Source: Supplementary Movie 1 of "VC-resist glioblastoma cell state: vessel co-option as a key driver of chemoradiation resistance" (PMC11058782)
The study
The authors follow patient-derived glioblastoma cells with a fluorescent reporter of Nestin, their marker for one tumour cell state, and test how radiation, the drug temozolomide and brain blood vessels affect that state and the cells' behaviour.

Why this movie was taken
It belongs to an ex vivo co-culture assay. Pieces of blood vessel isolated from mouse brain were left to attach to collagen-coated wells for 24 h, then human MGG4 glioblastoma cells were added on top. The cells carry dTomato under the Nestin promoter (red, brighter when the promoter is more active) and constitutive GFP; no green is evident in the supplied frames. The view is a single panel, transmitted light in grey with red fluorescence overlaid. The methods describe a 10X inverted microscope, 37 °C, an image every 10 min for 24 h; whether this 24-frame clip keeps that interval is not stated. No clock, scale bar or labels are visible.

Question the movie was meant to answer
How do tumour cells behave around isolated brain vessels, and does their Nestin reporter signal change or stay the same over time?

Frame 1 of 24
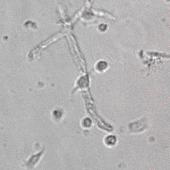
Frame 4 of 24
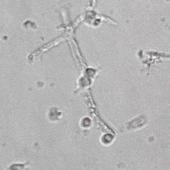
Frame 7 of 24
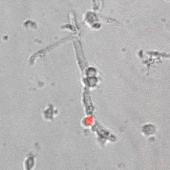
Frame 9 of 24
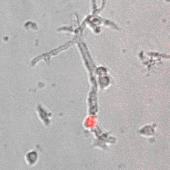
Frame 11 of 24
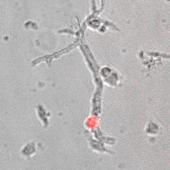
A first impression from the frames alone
DTomato appears first on the vessel-facing side of the cell, then fills it. Seen: in frames 4-7 the reporter signal is offset from the round transmitted-light body toward the vessel, with a dark crescent of cell on the far side. By about frame 9 it covers the body, and later the brightest part lies over the body with a paler part over the vessel. A constant channel misregistration would keep the same offset, so it does not explain the whole sequence. A freely diffusing cytosolic reporter should fill a round cell almost evenly. Inference: a thin, already positive part of the cell may reach toward or under the vessel, the body may roll into focus, or a second positive cell may lie at the wall, hidden by the vessel. Local reporter production is unlikely to stay localised. This affects whether the movie shows one cell switching on or a positive structure coming into view.

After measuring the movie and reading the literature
Lopsided reporter glow: fixed offset plus display saturation
In this one cell the red reporter seems to start on the vessel side and then fill the cell, but a red spot held about 2 pixels off the cell that only gets brighter until it saturates the display reproduces all 21 frames from frame 4 on; why the spot is off-centre cannot be tested in this file.

The cause of the lopsided red cannot be tested here: the file has no red landmark, no separate red or GFP channel and no depth. What can be tested, in this one cell, is whether the signal truly moves from one side to the whole cell. It does not need to.

The appearance itself is real. As the reporter comes on, a dark crescent about 2-3 px wide stays on the side away from the vessel in frames 5-10 and is gone from frame 13. Fig. 5E shows the same cell with the same lopsidedness, at 20 minutes per panel.

I then compared the centre of the red with the centre of the cell. Red lies about 2 px towards the vessel from its first measurable frame, and stays there after the cell looks full; it reaches 2.4-3.2 px in the last four frames. What changes is the spot's radius, from about 4.5 to 7.5 px. Using only the far edge of the cell, where the vessel cannot confuse the measurement, the offset is 1.7 px early and 1.65 px later, and red follows the edge with a slope of 0.99.

A model in which only brightness changes, with position fixed relative to the cell, beats a centred source in 21 of 21 frames, and leaves 1.9% against 10.1% of the red unexplained in eight frames not used to choose its settings. If the signal had spread to fill the cell, late frames should prefer a centred, larger source; 12 of 12 prefer the offset one. So the first reader's argument against a constant misregistration fails. Frame 4 is uninformative, because faint spots at several offsets decode identically, and the paler red over the vessel is at least partly expected from the 255 cap.

Against a perfectly fixed offset, 3 px fits better in five of the twelve late frames, and frame 24 looks two-lobed. Some late spreading along the wall is therefore possible; I did not fit two sources.

In the paper's other movie, a single cell switching on beside a vessel has red and green centres within about 0.4 px once red is clear, though up to 1.1 px while faint. That speaks against polarised onset as a rule, but it is one cell on another microscope.

I favour a channel shift or parallax for the fixed offset, at about 0.65, by inference. A foot against the vessel remains possible: glioma cells do send extensions to pericytes and merge with them. Nothing in this movie resolves one, and nothing here contradicts the authors' simpler statement that a cell brightens beside a vessel.

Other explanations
1. Real, steadily eccentric source (thick cytoplasm, foot at or under the vessel, tilt out of focus). For: it points to the vessel; offset rises to about 3 px and red half-maximum width reaches 13.5 px late. Against: no feature separates it from a channel shift; Movie 2's cell is not polarised. About 0.22.
2. Second positive cell at the wall. For: frame 24 looks two-lobed. Against: red follows the visible cell, slope 0.99; one round source leaves at most about 4% unexplained in every frame; the extra lobe lies on dark wall, where the cap admits more red. A two-source fit was not run. About 0.07.
3. Local reporter synthesis. Against: the offset does not relax over 20 frames; soluble fluorescent proteins diffuse fast (48-97 µm²/s in solution, abstract only), so mixing should take far less than a 20 min frame. About 0.02.
4. Frame-varying channel shift as main cause. Against: offset keeps one sign in 20 of 20 frames. About 0.04.
5. Compression alone. Against: centred sources decode within about 0.2 px of centre in x. Rejected, except that frame 4 is uninformative.

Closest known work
PMC11058782 (source, opened): same cell and onset; says nothing in the parts read about side, offset or registration.
PMC4102477 (nearest other paper opened): glioma cells on vessels extend flectopodia, transfer cytoplasm and merge with pericytes over 2-3 h. Same setting; differs in having labelled protrusions and no Nestin reporter onset. It is the precedent for rival 1 or 2, neither resolved here.
PMC5954143 (abstract only): chromatic shift must be corrected for registration. PMC5020695 (abstract only): diffusion of EGFP oligomers.
Left as new: no biology; only the measurement that this movie's red overlay is offset about 2 px throughout.

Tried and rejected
Dark-pixel segmentation of the body failed (1-35 px areas) and was replaced by a circle fit, then cross-checked with the far edge alone. Free-radius fits in frames 4-5 hit the smallest radius and are not trusted. First blur grid ended at its best value (3 px), so it was widened to 5 px; the optimum is 2.5-3 px. Movie 2 frames before 63 ignored (red 2-4 levels). No usable red fiducial was found. Not run: two-source fit.

